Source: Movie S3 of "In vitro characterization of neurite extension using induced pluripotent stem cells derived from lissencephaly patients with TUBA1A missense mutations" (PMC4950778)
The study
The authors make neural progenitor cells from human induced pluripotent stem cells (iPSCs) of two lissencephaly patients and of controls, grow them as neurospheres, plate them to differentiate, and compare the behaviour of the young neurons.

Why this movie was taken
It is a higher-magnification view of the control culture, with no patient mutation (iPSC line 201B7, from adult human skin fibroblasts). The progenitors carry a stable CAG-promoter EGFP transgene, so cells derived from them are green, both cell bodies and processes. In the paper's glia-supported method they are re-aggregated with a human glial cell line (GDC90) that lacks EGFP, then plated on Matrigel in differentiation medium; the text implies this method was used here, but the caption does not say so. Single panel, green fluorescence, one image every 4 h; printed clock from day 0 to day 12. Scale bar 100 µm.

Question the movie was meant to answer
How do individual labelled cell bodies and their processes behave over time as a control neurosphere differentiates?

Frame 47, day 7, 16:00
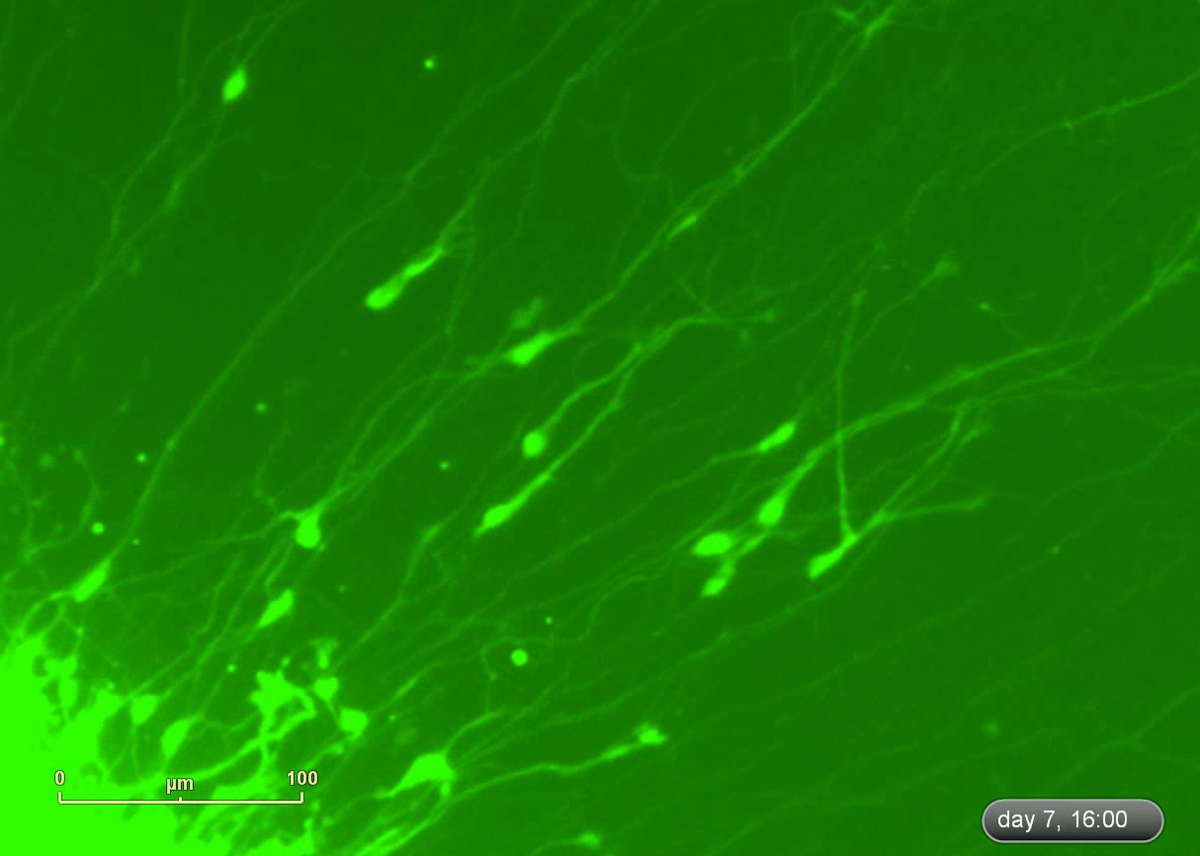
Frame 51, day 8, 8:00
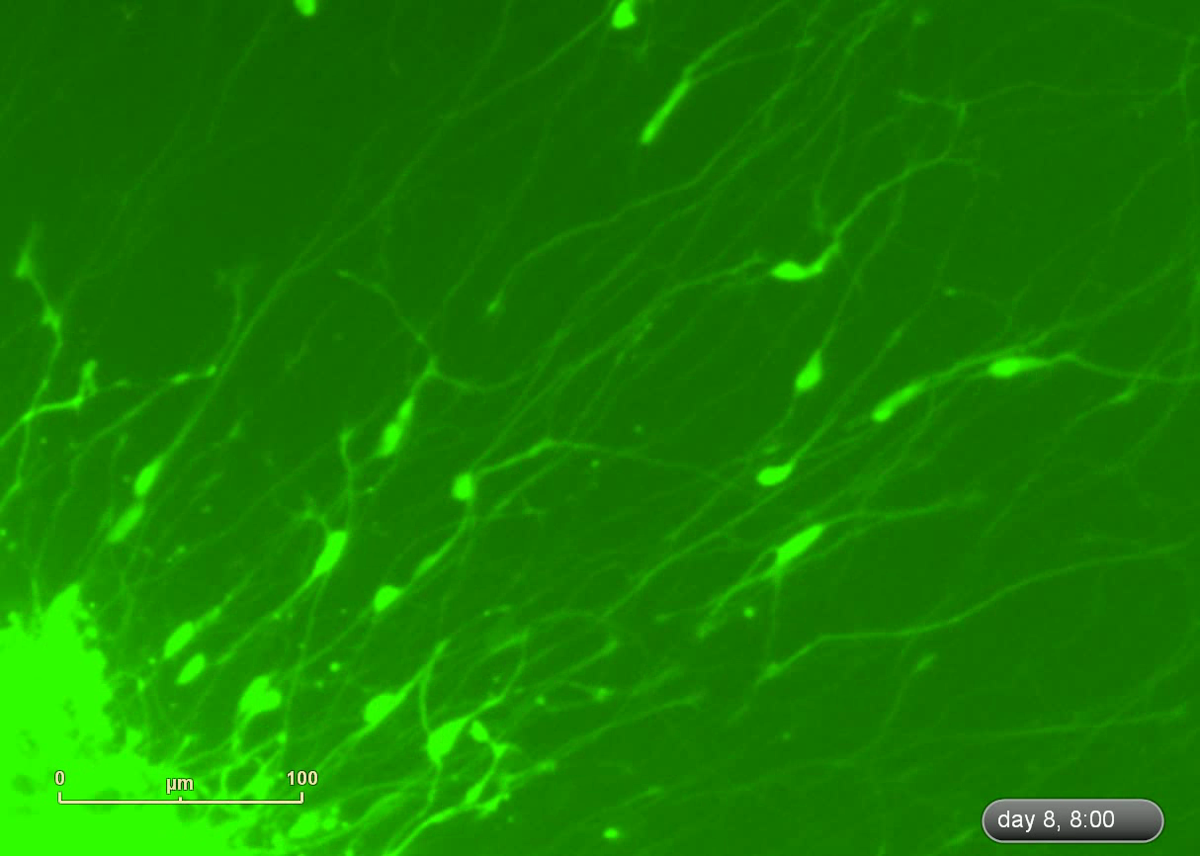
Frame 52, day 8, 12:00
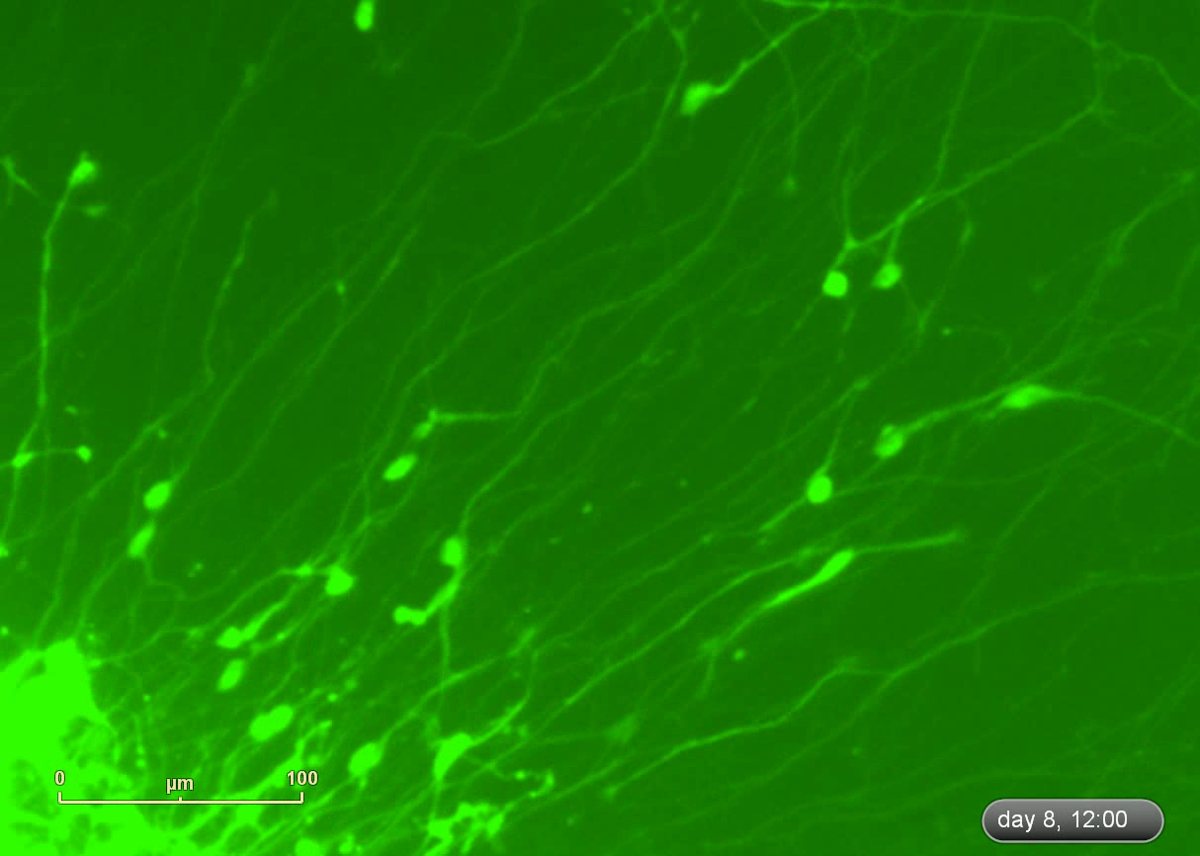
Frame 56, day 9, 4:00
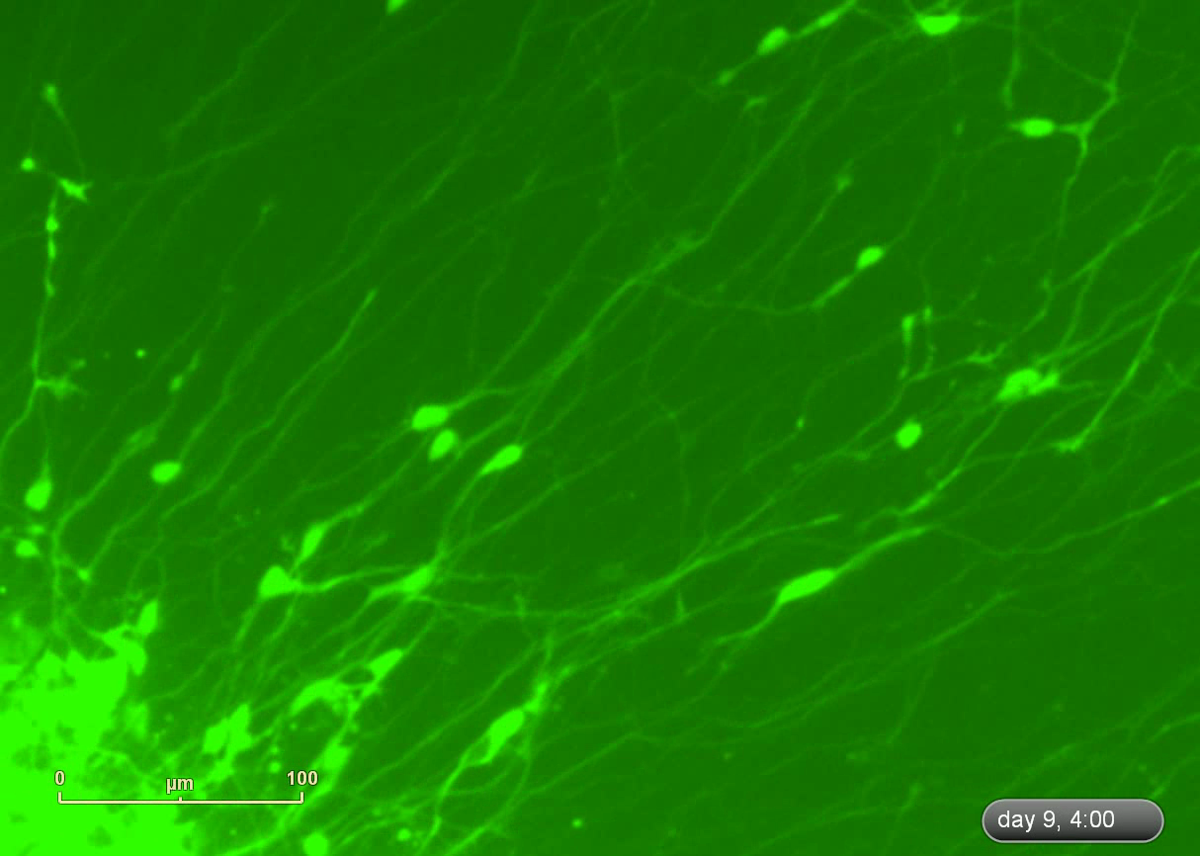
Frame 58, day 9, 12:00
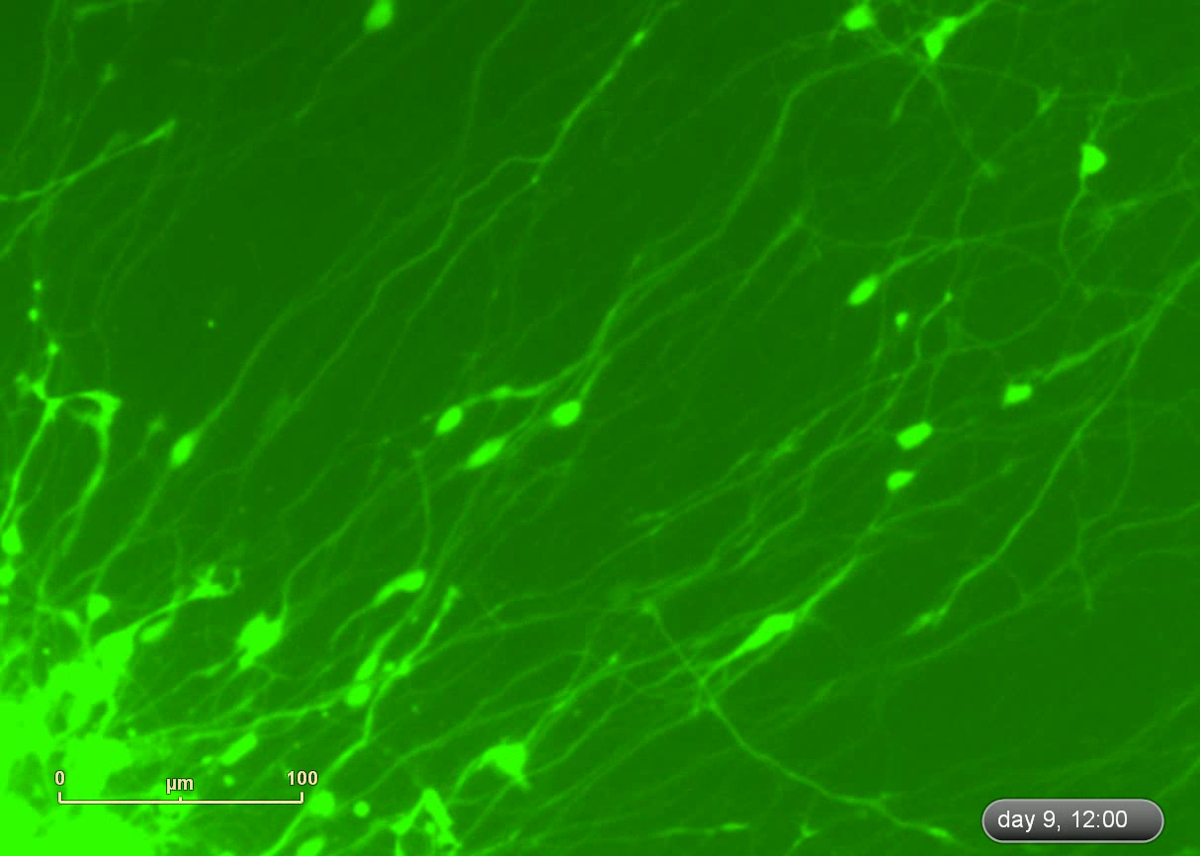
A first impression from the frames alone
Some neurons stop migrating for two days or more after reaching the outer field, while mid-field neurons keep moving. Seen: the isolated flank soma travelled roughly 120 µm from day 7, 4:00 to day 8, 12:00. A soma then stayed near the field border, within about 30 µm, until about day 10, 20:00. A second, distal soma stayed within about 35 µm from day 9, 12:00 to day 12, 0:00. Part of that drift is shared field shift, and its outline and processes kept changing. A third held a nearby site from day 10, 20:00 to the end. Over the same days, mid-field somata ran, regrouped and reversed. The notes describe pauses of hours, not a multi-day stationary state. Inference: this may be a migration stop linked to maturation, to the end of a usable neurite or glial track, or to loss of an outward cue. Identities rest on proximity at 4 h sampling, and the flank soma is at the image border.

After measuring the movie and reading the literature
Neurons lingering for days, no outer-zone link shown
Two young human neurons each stayed within a few tens of micrometres for about 60 hours, but both kept shifting, one then left or was lost, and in a second movie of the same control line lingering was about as common near the sphere as far from it.

What cannot be tested comes first. The movie has one colour, so neither maturity, glial tracks nor activity can be read, and the cause of any stop stays open.

The reader saw neurons that ran out and then stayed for two days or more, while mid-field neurons kept moving. Of the three stays, two are real long stays of one followed cell, one of those two lasts to the end, and the third has an insecure identity.

The field jumps by up to 41 pixels (17 µm) between frames, so I registered on neurites with cell bodies masked. The distal cell stays for 60 h, net about 15 µm, with no other cell body within 45 µm to be confused with. The flank cell stays about 64 h with net 11 µm, but it backed up about 19 µm and moved out about 24 µm within 4 h. By day 11, 16:00 its site was again in view and empty. It left or was lost.

Is this special to the outer zone? I found no link. In Movie S2, a wider view of a control sphere with glia, 22 of 54 or 20 of 85 two-day windows stay within 35 µm, depending on linking. Inner and outer shares are alike (0.37 and 0.44; 0.23 and 0.24), and the covered area does not depend on distance. This is one sphere, the linking limit cuts fast steps, and I did not show that the test would find a second class.

Some measurements lean the reader's way. Late outer steps are the smallest (6.1 µm per 4 h against 7.9 and 9.6), and late outer drift is slightly inward. Outer outward runs fall from 5 of 31 to 2 of 68 windows. Against a noise of 4.5 µm per step, and with few long tracks, these do not establish a stopping zone, nor exclude a weak one. Shuffling each cell's steps shows no long track clearly confined after allowing for 13 tests, although 9 of 13 lean that way.

I also withdraw a tempting alternative, that the whole culture slows. Outward drift falls in this movie, but the area covered does not change significantly with time in either movie, inner runs do not become rarer (4 of 61, then 7 of 100), and S2 keeps a small outward drift.

The paper, in the parts I read, reports translocation-like soma movement and day-5 neurite length, not stops. The nearest opened work describes granule cells that stop for 30-220 min and resume. What is left is a roughly 60 h stay in two human neurons: an ordinary-looking, unexplained extension of known pausing.

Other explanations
1) Maturation-linked stop of a minority (about 17%): for, 1 of 3 named cells (distal) stays 60 h to the end at near-noise steps; against, no second class detected, the flank cell did not remain, processes keep remodelling; no marker. 2) End of track or loss of an outward cue at distance (about 13%): for, outer steps are the smallest late (6.1 µm) and outer drift turns inward at f67-73 (-2.2 ± 1.0, or -4.1 ± 1.5 at the looser link); outer outward runs over 25 µm fall from 5 of 31 windows (f52-57) to 2 of 68 (f58-73); against, no dependence of Rg on distance in S2 or S3 and labelled neurites extend past the cells. 3) Different cells using one site in turn (about 10%): possible for the third site and not fully excluded for the border-cut flank soma; unlikely for the distal soma. Stage shift does not explain the two stays, which persist after registration, but it contaminates raw distances.

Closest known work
Nearest opened: PMC5483635 (review, passages): cerebellar granule cells stop for 30-220 min, then resume. Same: stop and resume. Differs: tissue, rodent, far shorter. What is left as new: a stay of about 60 h in 2 human iPSC-derived neurons, without known cause. Others opened: PMC4950778 (source): soma translocation stated, stopping not. PMC2951355 (passages): human progenitor-derived neurons up to 10 µm/h, imaged 2 or more days; no multi-day stay in matched passages. PMC2440755 (passages): 14.8-21.1% of fibre-apposed cortical neurons did not move in 30 min. PMC13368796 (passages): human assembloids, 15-17 h tracking, near-stationary cells included. PMC7118143 (opened, no passage matched). PMC3314167 (KCC2 ends interneuron migration): not in the open collection; title only.

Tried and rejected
Two drift methods agreed on the big jumps. The first S2 detector found 0-2 somata per frame; that null was discarded and the threshold lowered (overlay at frame 71, 20-82 somata per frame). Linking limit matters: in S3, 90 px gives median 48 h Rg 19.9 against 12.4 µm at 60 px, and 3 of 20 against 6 of 11 stays, so absolute dwell fractions are not relied on. The lower S2 outgrowth (y > 500 px) was left out. My earlier idea of a culture-wide slowing is withdrawn as unproven.

